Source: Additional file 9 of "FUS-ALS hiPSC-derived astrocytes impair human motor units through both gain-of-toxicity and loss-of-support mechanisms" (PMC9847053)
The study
The authors grow human motor neurons and astrocytes, both derived from induced pluripotent stem cells of ALS patients with FUS mutations or from gene-corrected controls, together with myotubes from a healthy donor's muscle, and test how astrocytes affect motor neurons and neuromuscular junctions. Motor neurons and astrocytes sit in one compartment of a microfluidic device and myotubes in the other; neurites can cross between them through 150 µm microgrooves.

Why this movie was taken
It is one of a set testing whether neuromuscular junctions work. Here both motor neurons and astrocytes carry FUS P525L. The myotube compartment was loaded with the calcium dye Fluo-4 (green, brighter when calcium rises) and filmed by confocal microscope with a 10X objective on day 28, one week after astrocytes were added. Potassium chloride (50 mM) was applied to the motor neuron/astrocyte compartment, not directly to the myotubes. Single panel; frame interval, scale and the frame of KCl addition are not given.

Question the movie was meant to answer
Does calcium in the myotubes change when the motor neuron/astrocyte compartment is stimulated, and if so in which myotubes and when?

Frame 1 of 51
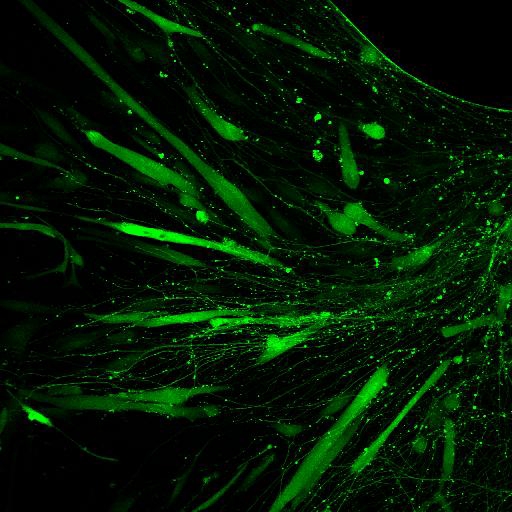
Donor myotubes lie here as long, tapering muscle cells, threaded by a dense mesh of fine, beaded processes. These are probably motor axons that have grown through the microgrooves, although Fluo-4 does not identify cell type and some could be astrocyte processes. The processes gather into a thick bundle on one side of the field, then fan out and run along or across many myotubes. That puts nerve and muscle in close contact but does not prove synapses.

At a working junction, a depolarised motor neuron releases acetylcholine, which opens receptors on the myotube. The resulting depolarisation releases calcium from the sarcoplasmic reticulum, and Fluo-4 should brighten. Because KCl is applied only to the FUS P525L motor neurons and astrocytes, a myotube response would point to transmission along the axons, provided KCl does not leak across.

This frame serves as the starting reference, and is presumably before stimulation. Most myotubes show dim to moderate Fluo-4 signal, while one slender myotube near the centre and a few shorter cells are much brighter. A single frame cannot separate raised resting calcium or spontaneous activity from uneven dye loading, cell thickness or poor health, so each myotube has to be compared with its own baseline.

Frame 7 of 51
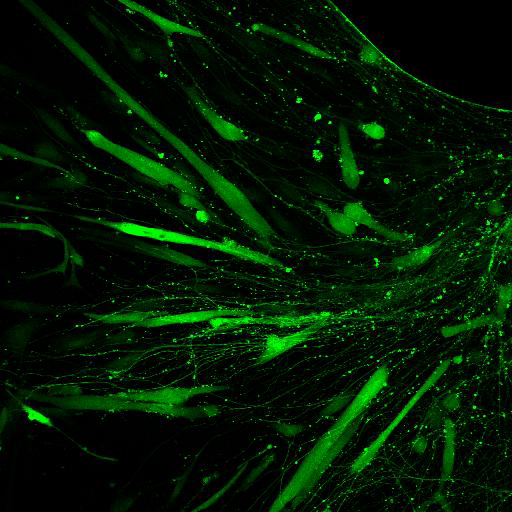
The myotubes stay at rest over this interval. None of them shows a clear Fluo-4 rise or fall from its own starting level, and no calcium wave travels along any fibre. None visibly shortens or pulls on its neighbours either, so there is no sign of contraction. The beaded processes also keep their layout, with no obvious surge of signal along the bundle.

The slender bright myotube near the centre and the bright shorter cells hold a steady signal. That weakens brief spontaneous firing as the reason for their brightness and leaves stable differences in dye loading, thickness or resting calcium, although transients shorter than the unknown frame interval could be missed.

This is probably still the pre-stimulus baseline, which would make a later jump easier to recognise. If KCl has already been added, it has not yet produced a detectable myotube response, so the quiet says nothing firm about whether these junctions work.

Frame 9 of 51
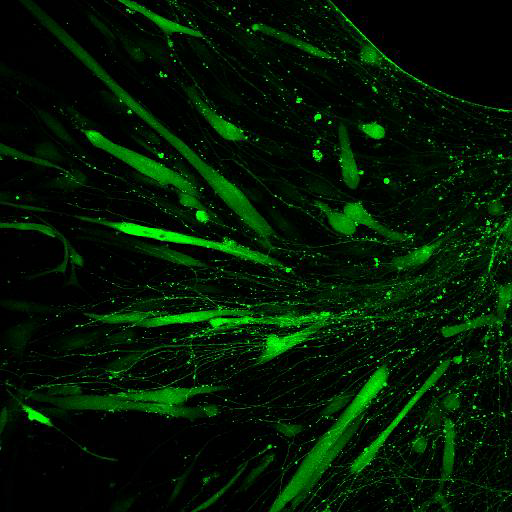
The myotubes remain at rest. Each holds its own Fluo-4 level, including the slender bright fibre near the centre and the broad fibres beyond the fan of processes, and none shortens. The beaded processes keep their course over the muscle, and their small variations in signal are no larger than the flicker between neighbouring frames, so they give no evidence of an arriving volley.

This extends the quiet baseline: there is no detectable spontaneous calcium release in the muscle, and no sign so far that transmitter from the FUS P525L motor neurons is driving it. The likeliest reason is that KCl has not yet been added or has not yet depolarised the neurons. Failed transmission would look the same at this point, so the stillness cannot distinguish an unstimulated junction from a silent one.

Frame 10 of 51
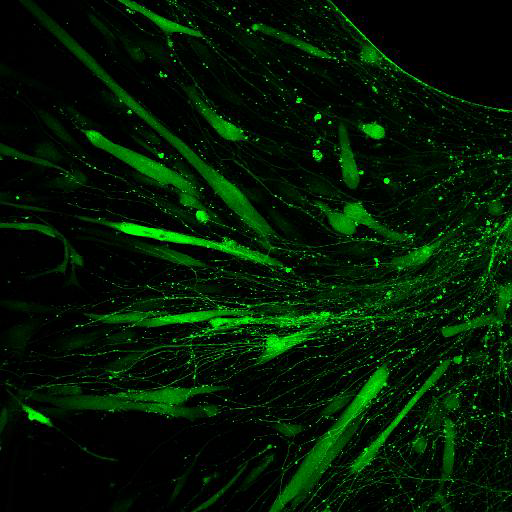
The fine processes, probably motor axons, now begin to take up calcium, and the rise starts on the side where they enter. In one frame interval the thick bundle and the middle of the fan gain roughly 15% in Fluo-4 signal; the far tips gain less, and the strands furthest from the bundle's axis have hardly changed. Strands that were broken into beads become more continuous along the same paths.

The likeliest cause is that KCl has reached the FUS P525L motor neurons. Depolarisation would spread along their axons and open voltage-gated calcium channels, which fits a rise that starts proximally. Companion recordings of the set also begin to change at about this frame, which supports stimulation as the cause, although astrocyte processes or leaked KCl could contribute.

No myotube rises with the axons. Several fibres, including the broad one at the far end of the fan, dim by about 5 to 12%, probably a slight focus shift as fluid is added, because they do so together. Such a shift could sharpen some strands, so the axonal rise still has to persist to count fully as a response.

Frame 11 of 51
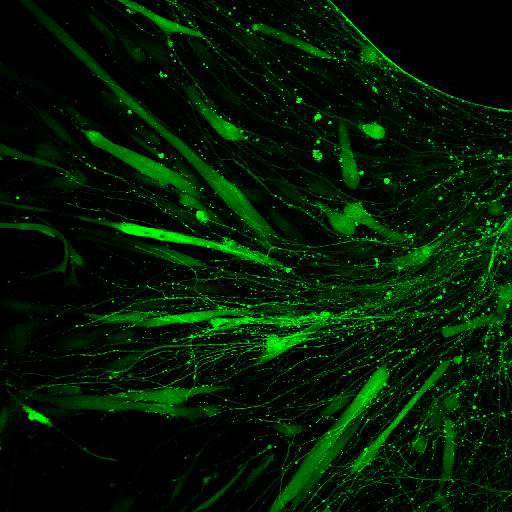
The processes, probably axons of the FUS P525L motor neurons, raise their calcium further, so this is now very likely a real response. This is the largest single step: the bundle and fan stand about 30% above their starting Fluo-4 level, and the strands lying among the upper myotubes, which had barely changed one frame ago, now join in. The beads stay in place and the gaps between them fill in, so the axons are gaining signal rather than moving. Rounded cells and myotubes lying among the brightening strands stay level, which a focus shift alone would not readily explain.

A rise that builds over successive frames fits sustained KCl depolarisation, with calcium entering through voltage-gated channels faster than the axons can clear it. It does not show whether the axons are firing.

The myotubes, even those crossed by brightening strands, still show no clear Fluo-4 rise or contraction. Synaptic delay at a mature junction is only milliseconds, so this lag may mean weak, immature or absent transmission, although sparse firing could also leave the muscle below threshold. Their quiet also argues against much KCl having leaked onto them, if they are excitable.

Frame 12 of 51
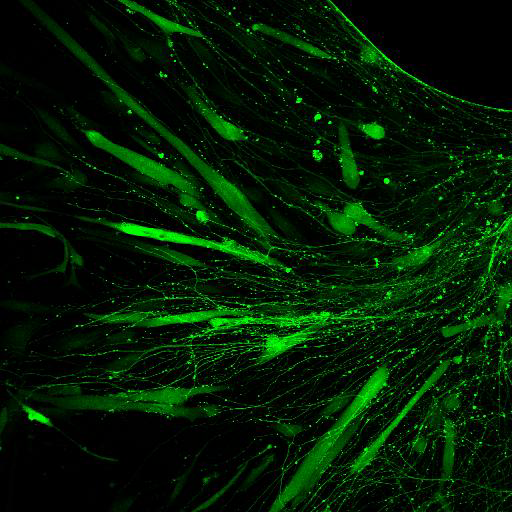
The processes, probably FUS P525L motor axons, hold their raised calcium for a third frame and gain a little more. Near the bundle the rise is already levelling, while the far strands, between the bright triangular cell and the broad myotube at the end of the fan, are still filling in along unchanged paths. Calcium is therefore building later in the distal axons than near their entry.

Spiking need not sustain it. In other cultured neurons, 10 mM or more external potassium often stops firing, probably by inactivating voltage-gated channels, yet keeps intracellular calcium raised (PMC7711227). If that holds here, an initial burst of spikes could be followed by depolarised but silent axons. Slow calcium clearance, or some KCl spreading through the microgrooves, could also account for the later distal rise.

The myotubes still show no Fluo-4 rise or shortening, including the broad fibre crossed by these strands. So nerve-side calcium is raised without a detectable muscle response; ineffective synapses, too little transmitter or poorly excitable myotubes could each explain this.

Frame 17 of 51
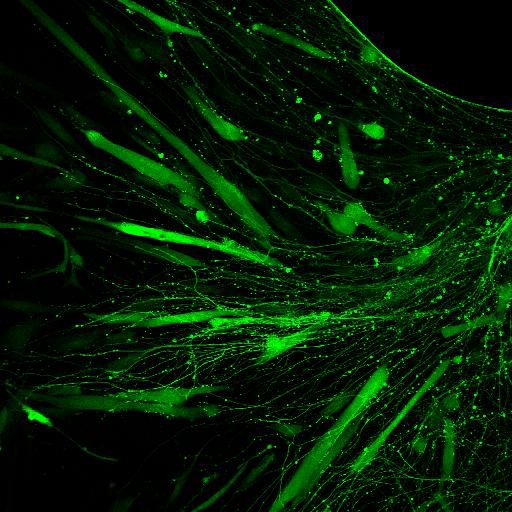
The processes, probably FUS P525L motor axons, now behave differently near and far from their entry. Near the bundle their calcium has levelled off, and among the upper myotubes it is at or just past its peak. The lower and distal fan keeps climbing, reaching about 40 to 50% above its starting Fluo-4 level. Strands beyond the bright triangular cell therefore fill in most clearly. Calcium entry is probably close to balanced by clearance proximally, while the distal axons still accumulate it, either because they depolarise later or because they clear calcium more slowly. Diffusion of some KCl through the microgrooves could also give such a delay, and slow focus drift could change the apparent size of the gain.

The myotubes still do not respond. The slender bright fibre, the broad lower fibres and the long upper one show no sudden rise, travelling wave or shortening. This longer silence makes a merely delayed response less likely, though brief transients between frames could be missed. The axons may not be firing, so the silence could reflect weak drive as well as poor release, few receptors or low muscle excitability.

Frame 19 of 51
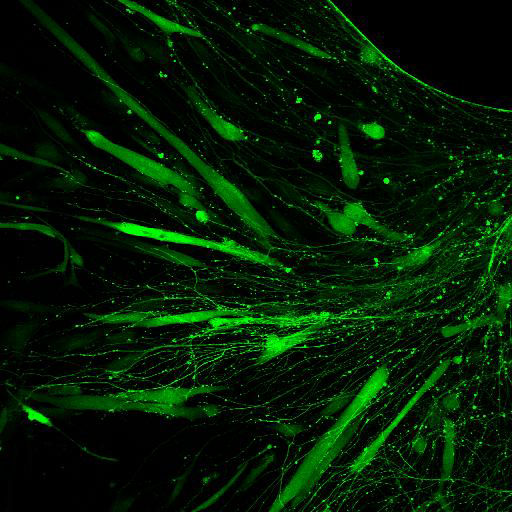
The processes, probably FUS P525L motor axons, start to lower their calcium near their entry while the distal ones hold it. Over these two frames the bundle, the middle of the fan and the strands among the upper myotubes lose roughly a quarter of their gain, whereas strands in the lower and far fan stay at or slightly above their earlier level. Recovery therefore begins where the rise came first. Inactivating calcium channels, with pumps still clearing calcium, could produce this; KCl becoming diluted near the axons would look similar.

The myotubes show no sudden response. Those lying within the fan, where contact with processes is densest, show no travelling wave or shortening, and neither do the more distant fibres. Several fibres toward the far and lower side brighten very slightly together, which is more likely a slow focus change than muscle calcium, because they all follow the same gradual course. With axonal firing not measured directly, the muscle's silence could reflect weak or absent drive rather than failed junctions.

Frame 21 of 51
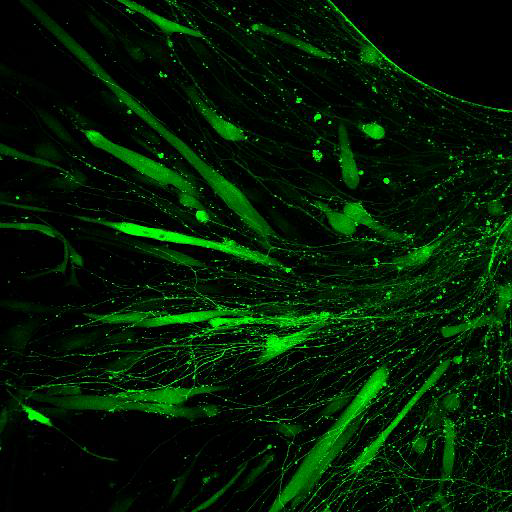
The processes, probably FUS P525L motor axons, continue to clear calcium from the bundle outward. The bundle and the strands among the upper myotubes have now lost about half or more of their gain, while the lower and far fan is still near its highest level. The decline follows the same order as the rise, so it is better explained by a calcium response passing through the axons than by one uniform focus change. Calcium channels inactivating while pumps keep clearing calcium could produce it during prolonged depolarisation.

The myotubes still show no convincing response. Several far and lower fibres, including the broad lower one and the slender bright one, are a few percent brighter than two frames ago. They rise gradually and together, as a small focus change would make them do, and there is no travelling wave or shortening. The long upper fibre does not rise. Transmission from nerve to muscle therefore remains undetected, even though the axons have by now held raised calcium for many frames.

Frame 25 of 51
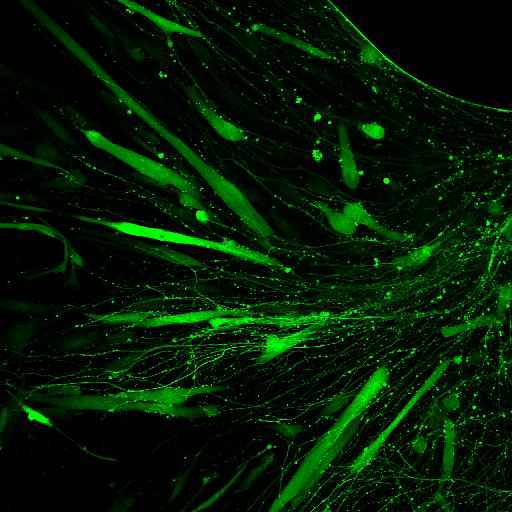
The slender, already bright myotube near the centre now raises its calcium, the first convincing muscle response in this movie. Right after the previous frame, within one frame interval, Fluo-4 fills the mottled, thicker part of the fibre almost evenly and strengthens along the shaft toward its tapered end. It then falls in each frame: the shaft, which is not saturated, loses half of its gain in about two frames and most of it by the current frame. The thick part looks bright for longer, partly because its signal is saturated. The fibre does not shorten.

A fast rise with a decay over several frames fits release from the sarcoplasmic reticulum followed by pumping back. Acetylcholine from an axon contacting this fibre could have triggered it, but it comes about 12 frames after the axons first brightened. That is far longer than synaptic delay, so late axonal activity or spontaneous release must be considered. Human myotubes in co-culture can fire spontaneously (PMC4672046).

The neighbouring myotubes show no matching jump, which argues against a focus shift or widespread KCl leakage. If this is transmission, it is so far sparse. The processes show no new surge; they are still clearing calcium.

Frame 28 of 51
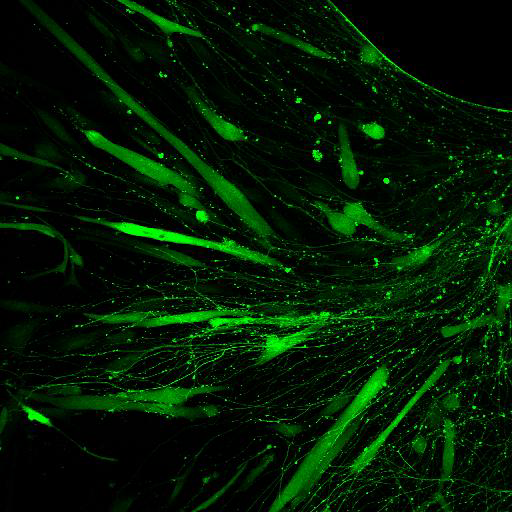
The slender responding myotube finishes clearing its calcium. Over three frames the small dark spots in its thick part stand out again, and both the thick part and the shaft return to, or slightly below, the level they had just before the rise. The fibre still looks bright only because it was bright from the outset. A rise within one frame followed by recovery over about five frames fits one release from the sarcoplasmic reticulum, with SERCA pumps probably taking the calcium back up. Full recovery argues against membrane damage or continuing leak. The fibre does not shorten.

No second myotube joins in. The broad lower fibres, the long upper one and those within the fan show no jump, so the response stays confined to one cell and does not spread to its neighbours.

The fine processes, probably FUS P525L axons, also go on clearing calcium. Near the bundle and among the upper myotubes they have lost most of their gain, and the lower and distal strands, which held it longest, are now falling clearly. The muscle event therefore happened while axonal calcium was already declining, so it was not set off by the initial surge. A late spike in one axon and spontaneous release both remain possible.

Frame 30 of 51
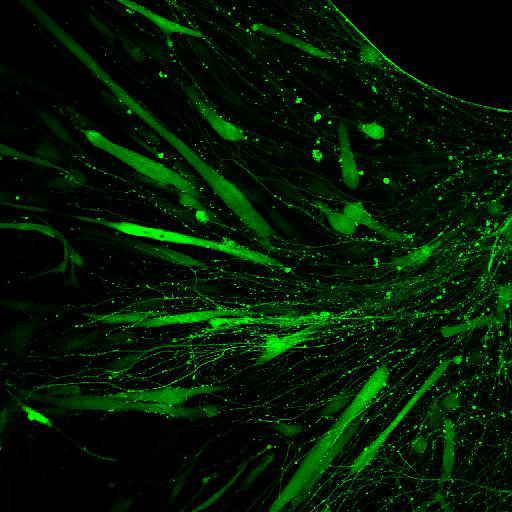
The myotubes are quiet again. The slender central fibre, which had recovered from its transient, keeps its dark spots and shows no second release. It dims slightly over these two frames, but so do other fibres toward the far and lower side, including ones that never responded, so this is probably a small focus change rather than calcium. No fibre shortens, and no other myotube rises, including those densely crossed by processes.

The fine processes, probably FUS P525L axons, change in opposite directions. Those near the bundle and among the upper myotubes gain about 5 to 10%, while those in the lower and distal fan keep losing calcium. Renewed entry in some axons is possible. However, a slight tilt or refocusing would also brighten one side while dimming fibres on the other, and it fits the shared dimming of the muscle better. This step is several times smaller than the earlier axonal rise, so it does not weaken the case that the earlier one was a response to stimulation.

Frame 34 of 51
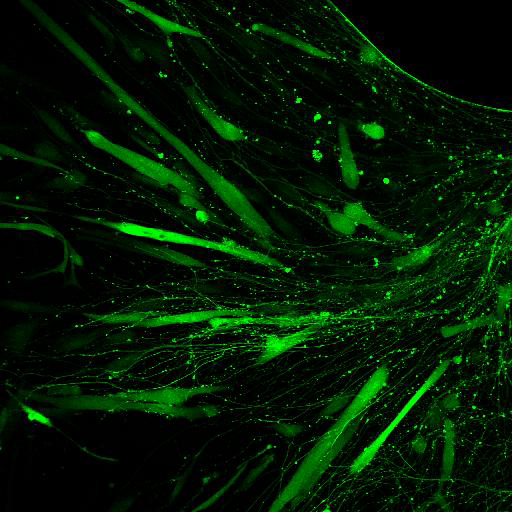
A second myotube now raises its calcium: the slender fibre lying parallel to the broad lower one, near the thick bundle of processes. It holds its baseline for three frames, then its Fluo-4 signal jumps by almost half along nearly its whole visible length within one frame interval. That speed and evenness fit a muscle action potential spreading along the membrane and triggering release from the sarcoplasmic reticulum. No wave is resolved, and the fibre does not shorten.

Its broad neighbour stays at baseline, so a focus shift or general KCl exposure is unlikely, though the fibres could differ in excitability. This fibre fires 12 frames after the first responder, which has long since recovered, and the two are not adjacent. That fits separate triggers, perhaps acetylcholine from different FUS P525L axons. Independent spontaneous release remains possible: cultured myotubes can fire without any neurons (PMC5095645, in rat). This fibre started only moderately bright, so high resting calcium is not needed for a response.

The processes show no matching surge. Those in the lower and distal fan are still losing calcium, so the muscle fires about 24 frames after the axonal response began, while that response is fading.

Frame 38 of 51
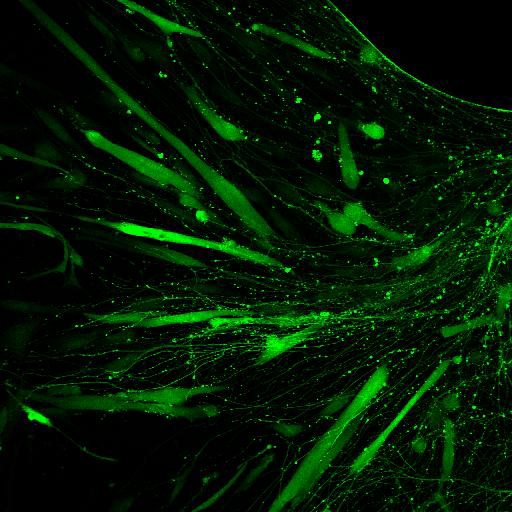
The second responder, the slender myotube beside the broad lower one, is clearing its calcium quickly. Its Fluo-4 signal falls in every frame along the whole shaft, losing half of the gain in about two and a half frames and some 70% by the current frame. This smooth, slowing decline after a one-frame rise fits a single release from the sarcoplasmic reticulum, with SERCA probably pumping the calcium back. Recovery argues against a damaged membrane leaking calcium, and the steady neighbours argue against bleaching or focus drift. No second peak appears, so any drive from the FUS P525L motor neurons was probably brief, although unresolved repeat release could have slowed the decay.

The first responder stays at its usual bright level, having recovered before this fibre fired. Its shaft had also lost half its gain in about two frames, so the two fibres handle released calcium at similar rates despite their different resting brightness.

No third myotube fires, the broad neighbour stays at baseline, and neither responder shortens. The processes show no surge, so a synaptic trigger is possible but unproven.

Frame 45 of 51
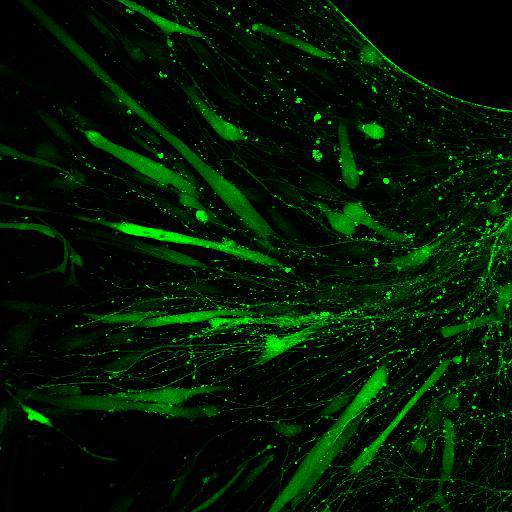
The second responder, the slender myotube beside the broad lower one, completes its calcium recovery. Its Fluo-4 signal eases down until it is back at the level it had before firing, then levels off with no second peak. The slowing fits SERCA pumps having less calcium to remove as the fibre nears rest.

The first responder, already recovered, loses a few percent of its signal over these frames. Fibres that never fired lose about as much, so this is probably slow bleaching or focus drift rather than continuing calcium clearance.

No new myotube fires, and neither responder fires again or shortens. The broad lower fibre, the long upper one and those within the fan show no jump. The processes, probably FUS P525L axons, have brought their calcium in the lower and distal fan back to its starting level, while the bundle stays somewhat brighter. If KCl is still present, this quiet fits depolarised axons that have stopped spiking or released too little transmitter, but two isolated spontaneous releases would look the same.

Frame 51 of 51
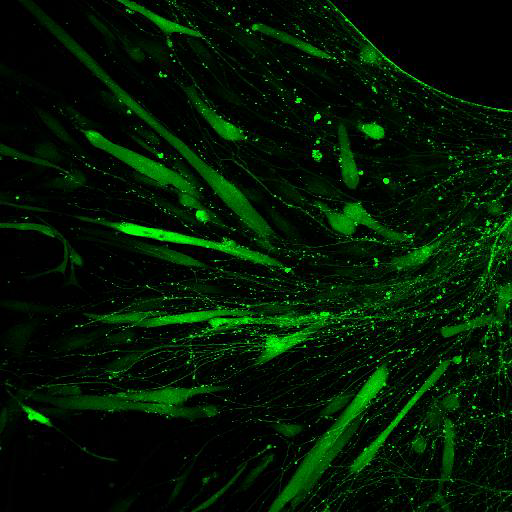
The muscle ends the movie at rest, with no new response over these last six frames. The second responder, the slender myotube beside the broad lower one, holds the level it had recovered to, so SERCA uptake and any calcium leak are probably close to balance. The first responder keeps its dark spots and a signal slightly below its starting brightness, so that brightness is a stable feature of the fibre, from high resting calcium, dye loading or thickness, and not a leftover of its transient. The fine processes, probably FUS P525L axons, are steady: those in the lower and distal fan are at or slightly below their starting level, while the bundle stays modestly brighter than it began.

Across the movie, the axons responded first and widely, from frame 10. Only two of the many visible myotubes then showed a clear calcium transient, at frames 22 and 34, and neither contracted. That pattern fits sparse, asynchronous transmission from the stimulated compartment. But the muscle events came 12 and 24 frames after the axonal rise began, and without acetylcholine receptor block spontaneous release in two fibres remains possible. The silent myotubes could be uninnervated, poorly excitable or connected by failing synapses.

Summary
Stimulated motor neurons should send spikes through the microgrooves and release acetylcholine, making contacted myotubes depolarise, release stored calcium and brighten with Fluo-4. Axons and myotubes were quiet through frame 9. From frame 10 the fine processes, probably FUS P525L motor axons, raised their calcium. The rise began in the bundle and middle of the fan, which peaked about 35 to 40% above start near frame 14. The lower and far fan peaked later, at roughly +50% around frames 19 to 23. Recovery followed the same order, and the far fan was back at its starting level by about frame 45. This order, with rounded cells among the strands staying level, supports a real calcium response; small focus shifts, best seen near frames 10 and 29, altered its apparent size.

Muscle responded late and sparsely. At frame 22 the slender, already bright central myotube rose within one frame interval and was back to its own level by about frame 28. At frame 34 a slender myotube beside the broad lower one jumped by almost half along its length, lost half the gain in about two and a half frames and recovered by about frame 45. SERCA probably cleared the calcium. No other myotube clearly responded, and none visibly contracted. Real times are unknown.

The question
Partly answered. Calcium changes in two myotubes: the slender central one at frame 22 and the slender one beside the broad lower fibre at frame 34. The broad neighbour, the long upper fibre and the others, including those within the dense fan, show no comparable transient. Sharp onset, recovery and quiet neighbours make these genuine, cell-specific events. KCl probably took effect at about frame 10, because the processes brighten then and the companion recordings examined begin to change at about the same frame. Both muscle events therefore follow stimulation, by 12 and 24 frames.

The movie does not establish that stimulation caused them. In two companion recordings with gene-corrected motor neurons, single myotubes already flash before the axons brighten, so unevoked events occur in this preparation. In another FUS-ALS study, tubocurarine blocked KCl-induced myotube responses but not spontaneous activity in myotubes grown alone (PMC13759529); no such block is shown here. The pattern fits sparse transmission, but spontaneous release remains possible, and one field cannot assign the sparseness to mutant motor neurons or astrocytes.

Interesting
1. Axonal calcium rose widely, yet the muscle fired only after axonal calcium had begun to fall. Sustained potassium often silences spiking in cultured neurons while keeping calcium raised (PMC7711227), so the axons may have been depolarised without firing. I am confident of the order, unsure of the cause. A voltage or calcium indicator expressed only in motor neurons, with brief optogenetic pulses instead of KCl, would test it.

2. In the two companion fields with corrected motor neurons, some myotubes fire just as the axons brighten. Here, and in two other fields with P525L motor neurons (one without astrocytes, one with corrected astrocytes), the first clear muscle event comes later. Impaired transmission could explain this, but with one field per condition it is only a lead. Counting time-locked responses over many fields, with and without curare, would test it; applying acetylcholine directly would separate absent input from poor excitability.

3. The first responder was unusually bright before firing, yet cleared its calcium about as fast as the second. Its brightness may therefore reflect dye loading or thickness rather than poor pumping. The timing is clear, though saturation limits the first fibre's measurement to its shaft. Ratiometric Fura-2 would measure resting calcium, and caffeine during faster imaging, followed by sarcomere staining, would test why neither fibre contracted.

